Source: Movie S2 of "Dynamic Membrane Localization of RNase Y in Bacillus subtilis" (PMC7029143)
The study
The authors use TIRF microscopy and single-particle tracking in living bacteria to study where RNase Y, a membrane-anchored enzyme that starts mRNA decay, is found and how it behaves over time.

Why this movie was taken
It is a control for the fluorescent tag. Strain SSB2063b carries RNase Y fused at its C-terminus to unmodified GFPmut1, made from a xylose-inducible copy at the amyE locus. It is to be compared with a strain whose GFP carries the A206K (monomeric) mutation, which reduces GFP self-aggregation. Cells were in mid-log phase in SMS minimal medium at 37°C, on an agarose pad. Single panel, greyscale: bright signal is RNase Y-GFP close to the glass. Continuous illumination, 100 ms exposure, stated duration 30 s; the file has 100 frames, so the time per frame is unsure. No clock or scale bar is visible; the camera pixel was 64 nm (about 17 µm field width if not rescaled).

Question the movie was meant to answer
How is RNase Y fused to unmodified GFP distributed near the cell surface, and does this change over time?

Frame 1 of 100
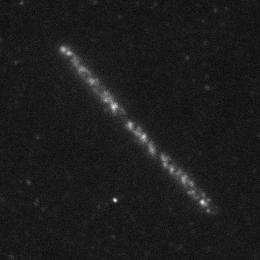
RNase Y is the endonuclease that makes the first cuts in many *B. subtilis* mRNAs, leaving fragments for exonucleases to finish. An N-terminal transmembrane helix anchors it, while its coiled coil, RNA-binding KH domain and catalytic HD domain face the cytoplasm. In principle it can therefore diffuse in the membrane and meet transcripts coming off the nucleoid and ribosomes. In other work it self-associates and interacts with partner proteins, so some clustering could be genuine. Here its C-terminus carries GFPmut1, whose weak tendency to dimerise could link neighbouring enzymes and enlarge or slow such clusters; the movie probes that risk.

The rod, roughly 15 µm long if the pixel size holds, is probably a chain of unseparated cells, because the RNase Y-GFP signal drops at two narrow gaps that would fit division sites. Within each segment the enzyme is spread along the membrane near the glass, but unevenly: many diffraction-limited spots sit on a dimmer, continuous signal, some brighter ones near the chain's ends. The spots probably hold several molecules each, though chance overlap of moving enzymes during the 100 ms exposure could add to the patchiness. One frame cannot separate mobile assemblies from fixed aggregates; persistence and movement of spots will.

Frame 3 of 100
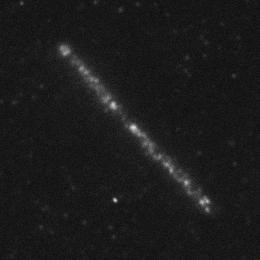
RNase Y is redistributing within the membrane in well under a second (two frame intervals, about 0.2–0.6 s depending on the true frame time), so much of the patchiness is not fixed aggregate. The pair of spots at one end of the chain becomes a single rounded patch filling the pole, and mid-chain spots fade while a neighbour beside the first gap brightens, perhaps shifted by about 0.3 µm. The immobile particle outside the cells stays put, which rules out stage drift. Lateral diffusion of small assemblies probably explains this, with chance overlap and short-lived encounters making spots appear and dissolve; individual identities cannot be followed at this density.

Some foci last longer: one bright spot beside the first gap barely moves, so a slower, more clustered or transiently bound fraction may coexist, whether native or GFP-linked.

The second gap has now filled with signal, which weakens my reading of it as a division site; the first remains dim.

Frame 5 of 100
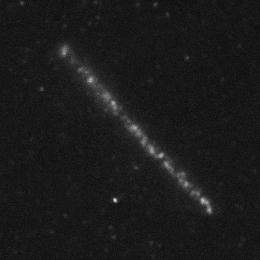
RNase Y-GFP keeps exchanging between brighter assemblies and the dimmer membrane pool. The two foci flanking the first gap weaken and spread along the cell from one frame to the next, while a compact focus forms in the segment toward the rounded polar patch, where the previous frame showed only a diffuse streak. Small, mobile enzyme groups converging and dispersing would explain this; a large GFP-locked aggregate should hold its shape and brightness, as the particle outside the cells does. Bleaching alone cannot create the new focus, though chance overlap could.

My earlier case for a slow fraction is weaker, since those lasting foci have lost intensity; the sites still hold signal, however, so molecules may turn over there or only part of an assembly may leave.

At the opposite pole, separate spots give way to a curved streak reaching the tip, probably enzyme spreading around the polar membrane. The rounded patch narrows but persists. Some signal now crosses the first gap too, so its status as a division site is uncertain.

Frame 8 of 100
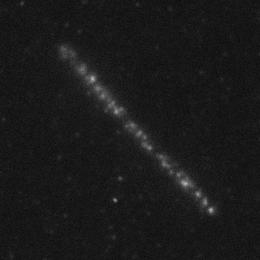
RNase Y-GFP keeps moving through the membrane over these three frame intervals (about 0.3–0.9 s), but its local mobility is not uniform. The compact patch at the rounded pole becomes broader and loses about 30% of its signal, roughly twice the loss along the whole chain. Some enzyme therefore probably leaves the pole near the glass as well as bleaching. Its destination is not shown: the membrane directly beside the pole does not brighten, and spots about 1.7 µm inward gain only slightly.

Two foci behave differently. The one that formed in the segment next to that pole stays within roughly 0.1–0.2 µm of its position, and another, in the segment at the opposite end, stays put and strengthens. This revives the case for a slower fraction, perhaps clusters held by RNase Y contacts, bound mRNA or GFP pairing; the movie alone cannot say which.

Both dim gaps are distinct again at their earlier sites, which favours constrictions or septa that diffusing enzyme only intermittently obscures. One correction: the particle outside the cells dims markedly, so it is a position reference, not a brightness standard.

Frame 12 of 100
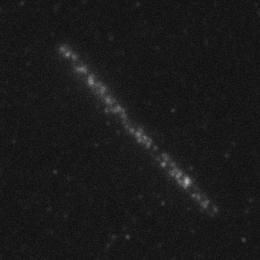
RNase Y-GFP continues to rearrange, and even its brightest accumulation is internally fluid. In the segment at the chain's opposite end, the focus I called stationary breaks into several spots, brightens as a two-lobed cluster, then becomes a focus at the cluster's poleward edge. The zone lasts about 0.4–1.2 s while its substructure changes almost every frame. That fits small assemblies or molecules exchanging within a favoured region better than one rigid GFP-locked aggregate, though overlap remains possible.

At the adjacent pole, the compact focus fades within a couple of frames to diffuse signal, probably through dispersal, bleaching or both; two neighbouring spots hold position longer before weakening. The focus near the rounded pole also persists, but dimmer and elongated.

A narrow trail of enzyme crosses the first gap while the second stays dim, so a constriction is possible there but a closed septum is unproven. The off-cell particles used as references have vanished, so they no longer serve as position markers.

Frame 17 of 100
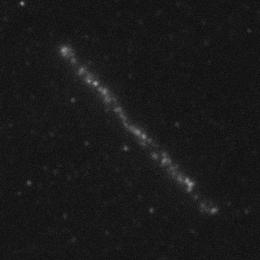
RNase Y-GFP re-enters the rounded pole, where a compact focus reappears at the tip and grows into the rounded patch that had faded earlier. Bleaching alone cannot reverse such a loss, so the enzyme probably exchanges between pole and neighbouring membrane, giving a recurrent polar enrichment rather than a permanent deposit.

Next to that pole, a bright, compact focus forms about 0.3 µm from the earlier elongated one, barely moves for three frames, then dims as neighbouring spots appear. Pausing and dispersal on this sub-second scale suggests transient self-association, partner or mRNA contact, or brief GFP pairing, more than an irreversible aggregate.

The cluster in the opposite end segment persists, shifting slightly poleward and ending as a branched group of spots. Beyond it, enzyme thins out while the polar tip brightens.

A narrow strand again crosses the first gap, consistent with continuous but constricted membrane there. A spot now lies within the second gap too, leaving a closed septum unproven.

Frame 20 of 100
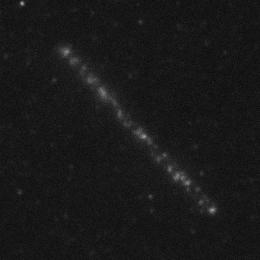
RNase Y-GFP shows slow and fast behaviour side by side. In the segment between the two gaps, one focus stays in place to within about 0.1 µm through all four frames (about 0.3–0.9 s), while the streak beside it contracts into a patch. This is so far the clearest support for a slower fraction, perhaps enzyme held by partners, mRNA or GFP pairing. A particle far outside the cells also stays put, so there is again a position reference.

Elsewhere assemblies keep reorganising. The branched cluster near the opposite pole first narrows, then splits into several spots extending back along the segment, as expected if a loose group of assemblies disperses. At that pole, the curved streak gathers into a compact, brighter focus at the tip, while the rounded pole's focus spreads and partly separates from a second patch. The compact focus in the rounded-pole segment is gone by the next frame, whereas its neighbour persists.

Both gaps remain dim but are faintly bridged, so their septum status is unchanged.

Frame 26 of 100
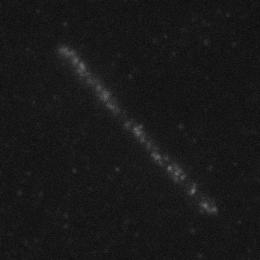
RNase Y-GFP still shows slow and fast behaviour, now more clearly separated. In the segment between the gaps, the focus noted earlier stays within about 0.1 µm of its position until the frame before this one (about 0.5–1.5 s). Neighbours appear on either side, making a row of spots roughly 0.5 µm apart that holds for several frames. By now the row has collapsed to one dimmer cluster, so even this slower fraction probably reflects temporary holding by mRNA, partner proteins or GFP pairing, with bleaching perhaps hastening the loss: about half the chain's starting signal has now gone.

In the opposite end segment, the scattered spots gather into one bright focus that lasts only about two frames before dispersing, which argues against an irreversible GFP-linked aggregate there, although overlap could contribute.

Both polar accumulations loosen into patches of weaker spots, as spreading enzyme and bleaching would predict. The first gap is dim again. The second is not only bridged but occupied, because a focus forms at the gap's own site and lasts three to four frames, which makes a closed septum there less likely.

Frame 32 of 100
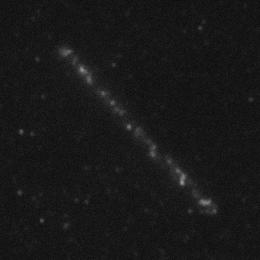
RNase Y-GFP gathers into fewer, more separate foci here while the chain's total signal hardly changes. About half of the starting signal had already gone by the last note, mostly through bleaching, but over these six intervals the brightest sites gain roughly a quarter and the membrane between them loses about a tenth. Enzyme concentrating at some sites explains this better than bleaching of the mobile pool alone.

Between the gaps, last note's dimmer cluster keeps its position for four further intervals (about 0.4–1.2 s), then fades to a diffuse patch. This supports a slower fraction with limited residence. A compact focus appears about 0.6 µm away, beside the first gap, before that fading, and remains. It could be new arrivals or part of the older cluster.

Beyond the second gap, scattered spots give way to a cluster that brightens over the last three frames while moving no more than about 0.1 µm; a bright bar also gathers near that pole. Local recruitment would explain both, with mRNA, partners or GFP pairing possibly holding the enzyme, though overlap or fluorophore blinking could contribute.

Enzyme at the second gap's site falls to about half its recent level, but a streak still reaches into it and the darkest stretch now lies about 0.4 µm further poleward, so no fixed constriction is evident there.

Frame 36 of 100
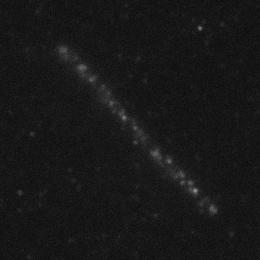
RNase Y-GFP assemblies near the chain's tip and along the segment next to it are turning over, some faster than others. The bar near the pole loosens within one frame interval into a faint ring of enzyme around the polar membrane, and a compact focus then gathers at the tip. The stronger cluster in that segment holds its place for two further intervals before breaking into separate spots. About 1 µm poleward, a focus brightens where signal had been faint and stays put into the next frame. Local assembly or arrival from the dispersing cluster could explain it; single enzymes cannot be followed here.

Another cluster persists throughout (about 0.4–1.2 s) but creeps roughly 0.3 µm from the between-gap side onto the second gap's original site, which becomes one of the richer stretches of the chain. A slow assembly is therefore not rigidly anchored, and a closed septum there is unlikely. The focus beside the first gap spreads and disappears, while another strengthens within that gap's site; passage between them is possible but unproven. Repeated dispersal argues against permanent GFP-locked aggregates, without excluding brief GFP pairing.

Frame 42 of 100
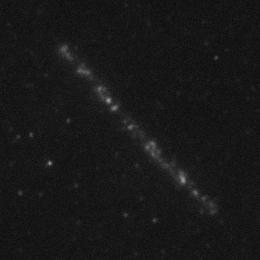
RNase Y-GFP assemblies move in steps here, holding position for several frames and then rapidly giving way to foci nearby. A bright mid-chain focus disappears within one frame interval while a neighbour about 0.7 µm away persists, strengthens, stays within about 0.2 µm for four intervals (about 0.4–1.2 s), then starts to dim. Further along, a pair of foci about 0.6 µm apart sharpens and holds still. Off-cell particles rule out drift, so temporary capture by mRNA, partner proteins or GFP pairing, followed by release, would fit, though blinking and overlap could mimic it.

A larger cluster toward the pole with last note's tip focus survives the whole interval (about 0.6–1.8 s), but ends as an open, ring-like group, so its enzyme is still rearranging. Spots beyond it condense into a brighter focus while the tip focus disperses.

The lost focus had occupied the first gap's site, which is now dim once more. RNase Y can therefore gather in that gap, so its dimness marks at most a place where enzyme is often sparse, not a membrane-free break.

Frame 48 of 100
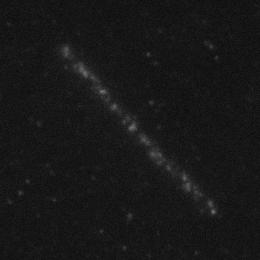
RNase Y-GFP gathers at some membrane sites while leaving others, so enrichment is being redistributed even as total signal falls slightly. The ring-like cluster toward the pole that had lost its tip focus flattens and thins over several frames, leaving weaker patches. The brighter cluster nearer that pole spreads along the membrane, then gives way to small foci slightly poleward. Meanwhile a focus returns at the tip and lasts four intervals (about 0.4–1.2 s), ending as two spots. Bleaching cannot cause such gains; lateral diffusion with temporary capture could, although blinking may contribute.

Nearer mid-chain, the neighbour that had begun to dim loosens into an open group of spots and then recompacts into a bright focus at nearly the same place, probably as small assemblies meet. Last note's pair splits its behaviour: one focus dissolves, while the other dims but stays within about 0.2 µm for all six intervals (about 0.6–1.8 s), a residence comparable with the held focus between the gaps earlier. Binding partners, mRNA or GFP pairing could all hold it.

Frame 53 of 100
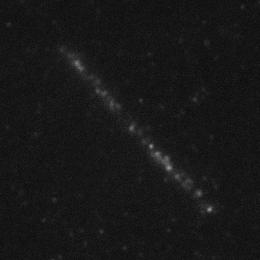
RNase Y-GFP shifts its enrichment inward from one pole while small assemblies elsewhere hold their places. The patch at the pole without the tip focus loses about half its signal over about three frame intervals. Roughly 1.3 µm inward, a focus forms, brightens and stays within about 0.1 µm for three intervals. Bleaching could explain the loss but not the gain; enzyme leaving the pole and being captured could explain both.

In the other half of the chain, a loose patch condenses, then becomes a row of foci reaching toward the tip-focus pole, as the neighbouring poleward cluster thins to a faint ring. Local exchange between them is plausible but untracked. Between that row and mid-chain, a compact focus appears at frame 52 where there had been only faint signal, and sharpens in the next frame; sudden capture of a small assembly or a fluorophore switching on would both look like this.

The compact mid-chain focus keeps its position for all five intervals (about 0.5–1.5 s), dimming and partly recovering, so enzyme may turn over at a held site, though blinking could do the same. The tip's two spots merge, loosen and recompact there, again unlike a rigid GFP-locked aggregate.

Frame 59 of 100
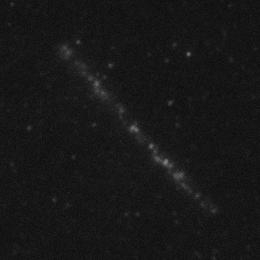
RNase Y-GFP keeps one small assembly almost fixed while enrichment around it keeps moving. The compact focus just off mid-chain that appeared at frame 52 stays within 0.1 µm for six more intervals (about 0.6–1.8 s), making seven in all (about 0.7–2.1 s), while a stationary off-cell particle rules out drift. That strengthens the case for a held fraction; partners, mRNA or GFP pairing remain candidates. A fluorescent particle on the glass beneath the cell could look the same, although ones this bright and lasting are rare outside the cells.

Its mid-chain neighbour, about 1.7 µm away, keeps its site but changes shape: a satellite about 0.5 µm away appears for about three frames and vanishes as the neighbour broadens into a lobed cluster. Merging would fit, though blinking could too.

At the pole without the tip focus, last note's inward focus fades. A cluster then forms about 1.6 µm further inward, and signal returns to the pole, so that inward shift was not lasting. The tip focus disperses into a faint ring, briefly recompacts, then weakens again, indicating a polar pool still in exchange.

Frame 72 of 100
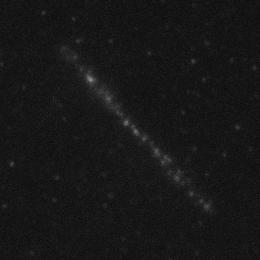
RNase Y-GFP loses some of its held assemblies here, yet returns to some of the same membrane sites. The compact focus just off mid-chain, present since frame 52, keeps its position for four more intervals, then drops to about half its brightness and is gone by about frame 66. It was therefore held for at least eleven intervals (about 1.1–3.3 s). A brighter focus about 1.4 µm further along holds for about six intervals before loosening into separate spots. So even the slow fraction has finite visible residence, although bleaching could hide enzyme that remains.

The lobed mid-chain cluster compacts, disperses to a streak by frame 65, then re-forms within about 0.2 µm of its old site before giving way to a row of foci. Repeated capture by local mRNA or partner proteins would explain this, but chance regrouping or GFP pairing could too.

Both poles exchange enzyme. A focus returns at the tip around frames 65–69, roughly doubling the polar signal, then fades. Toward the other pole, the inward cluster spreads into a speckled stretch, and a bright focus then appears about 0.8 µm poleward as the pole itself dims; local exchange is plausible but untracked.

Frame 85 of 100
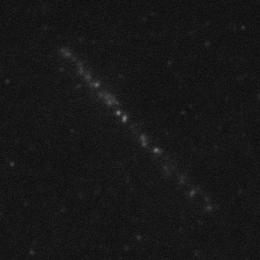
RNase Y-GFP exchanges some held assemblies for new ones as the pool visible near the glass thins by about another quarter. The bright focus near the pole without the tip focus fades over about seven frame intervals (about 0.7–2.1 s), shifting no more than about 0.3 µm, and is gone by frame 81. The pole itself brightens into a compact focus around frame 79, then loosens, and another focus appears about 1 µm poleward of the lost one. Enzyme released from the old site could supply both.

Mid-chain, the row of foci dissolves, then an elongated focus appears within about 0.3 µm of one old site and resolves into two compact foci about 0.5 µm apart. Small assemblies captured side by side by mRNA, partners or GFP pairing would fit. However, an off-cell particle vanishes and reappears in place, so blinking may mimic such returns.

This pair lies within the first gap's original site, now among the richest stretches of the chain, so that gap cannot lack membrane. Toward the tip-focus pole, clusters thin, but a weak focus about 1.9 µm from the tip fades and returns within about 0.2 µm, so one site is probably reused.

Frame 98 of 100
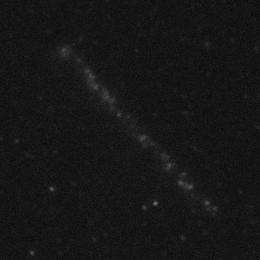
RNase Y-GFP keeps two small assemblies almost fixed while enzyme around them rearranges. The mid-chain pair about 0.5 µm apart stays within roughly 0.2 µm for at least ten intervals (about 1.0–3.0 s), weakens, and by the end only one focus is clear. A stationary off-cell particle rules out drift. Capture by mRNA, partners or GFP pairing would fit; bleaching could explain the lost signal without release. The weak focus nearer the tip-focus pole also holds its site until about frame 93, then vanishes.

Enzyme reaches the dim stretch beside this pair, forming a nearly continuous row of foci by frame 91. That argues against a fixed membrane-free gap there. The row then blurs into diffuse signal by frame 96, and clusters reappear by frame 98, extending toward the nearer pole. On the pair's other side, a bright focus lasts about five intervals before spreading, and its pole regains a rounded patch.

Thus neither permanent aggregation nor uniform diffusion fits this control. GFP's contribution can be judged only against the A206K strain.

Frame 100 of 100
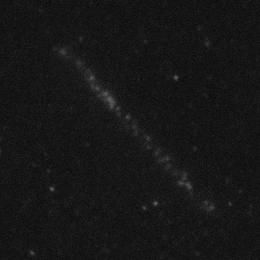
RNase Y-GFP is still exchanging between membrane sites in the last two frame intervals (about 0.2–0.6 s), with no sign of settling into fixed aggregates. In the long-held mid-chain pair, the focus that had nearly vanished regains signal at its old place, about 0.6 µm from its partner, which now dims. So its earlier weakening was not simply permanent bleaching. Fresh enzyme captured there would fit, but an off-cell particle also appears abruptly, so blinking could do the same.

Beside the pair, a cluster gathers into the brightest patch in the chain. On its other side, a cluster disperses into weak spots within one or two intervals. Nearer that pole, two foci keep their places throughout, while the tip's spots loosen into an open patch.

The movie therefore ends with both mobile and briefly held enzyme still present. The visible pool is far dimmer than at the start, probably mainly from bleaching, so late foci may contain fewer fluorescent molecules.

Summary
RNase Y is anchored in the membrane by an N-terminal helix, while its catalytic part faces the cytoplasm and starts mRNA decay, so lateral diffusion can bring it to transcripts and partners. Here the RNase Y-GFPmut1 fusion formed many small, changing assemblies over a dimmer membrane signal along a rod about 14.5 µm long, probably a chain or filament. The pattern kept only about half its resemblance to itself after two frame intervals (about 0.2–0.6 s; the file spans roughly 10–30 s). A slower fraction also existed: one compact focus appeared at frame 52 and stayed within 0.1 µm until about frame 63 (1.1–3.3 s), and a pair held for at least ten intervals late on (1.0–3.0 s). Polar patches dispersed and returned. Dimming, probably mainly bleaching, was fastest at the start: about half the signal had gone by frame 26, it then held nearly level to about frame 53, and roughly 28% remained at frame 100, with exchange still continuing. Diffusion with temporary capture by mRNA, partner proteins or GFP pairing would explain this, but the movie does not identify the holder.

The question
Largely answered for distribution and change; the effect of the tag is only partly answered. Near the glass, RNase Y with unmodified GFP is distributed all along the chain, including the poles, as uneven foci on a diffuse signal (frames 1 and 12). Foci present in frame 1 are replaced by others in frames 12, 36, 59 and 100, and frames 1–5 already show rapid rearrangement. Some foci hold for a second or more (frames 52–63 and 85–95), but no lasting large aggregate forms. In the companion A206K movie the pattern reshuffles at nearly the same pace per frame (half-lost in slightly over two frames), and at matched brightness it is about as patchy. These two fields therefore give no sign that unmodified GFP locks RNase Y into static aggregates, although one field each cannot exclude a modest effect. Blinking, overlap and the uncertain frame time prevent measurement of cluster size or true speed.

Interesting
1. Polar enrichment recurs. The rounded pole loses its patch by about frame 8, regains it by frame 17, loses it by frame 52, regains it by frame 60, and repeats this around frames 72–79 and 88–98. Poles may transiently retain RNase Y, or curved membrane may vary in how much signal it puts in the TIRF field. Confidence is high for recurrence, low for cause. FRAP at poles with a membrane-dye control would test it.

2. Some sites seem to be reused. A mid-chain cluster re-formed within about 0.2 µm of its site after frame 65, a weak focus about 1.9 µm from one pole flickered in place from about frame 66 to 93, and one of the late pair regained signal by frame 100. Local transcripts or partners could recapture enzyme; in other work, blocking transcription cut the slow RNase Y fraction from about 48% to 10% (PMC8565344). Yet RNase Y still forms membrane foci after transcription is inhibited (PMC8945944), as the paper's rifampin movie also shows, so new mRNA is not needed for every focus. Blinking or particles on the glass are further alternatives. Confidence is low. RNA-binding mutants and sparse photoactivatable labelling would test it.

3. The two dim gaps of frame 1 do not stay dim. The second site becomes one of the richer stretches for most of frames 34–60, and the first, often dim until about frame 63, holds the bright pair from frame 83. Open constrictions, or chance depletion within one long cell, fit better than closed, membrane-free breaks. Confidence is moderate that the gaps are not fixed, low on anatomy. A membrane dye with FtsZ, plus bleaching one segment, would distinguish them.

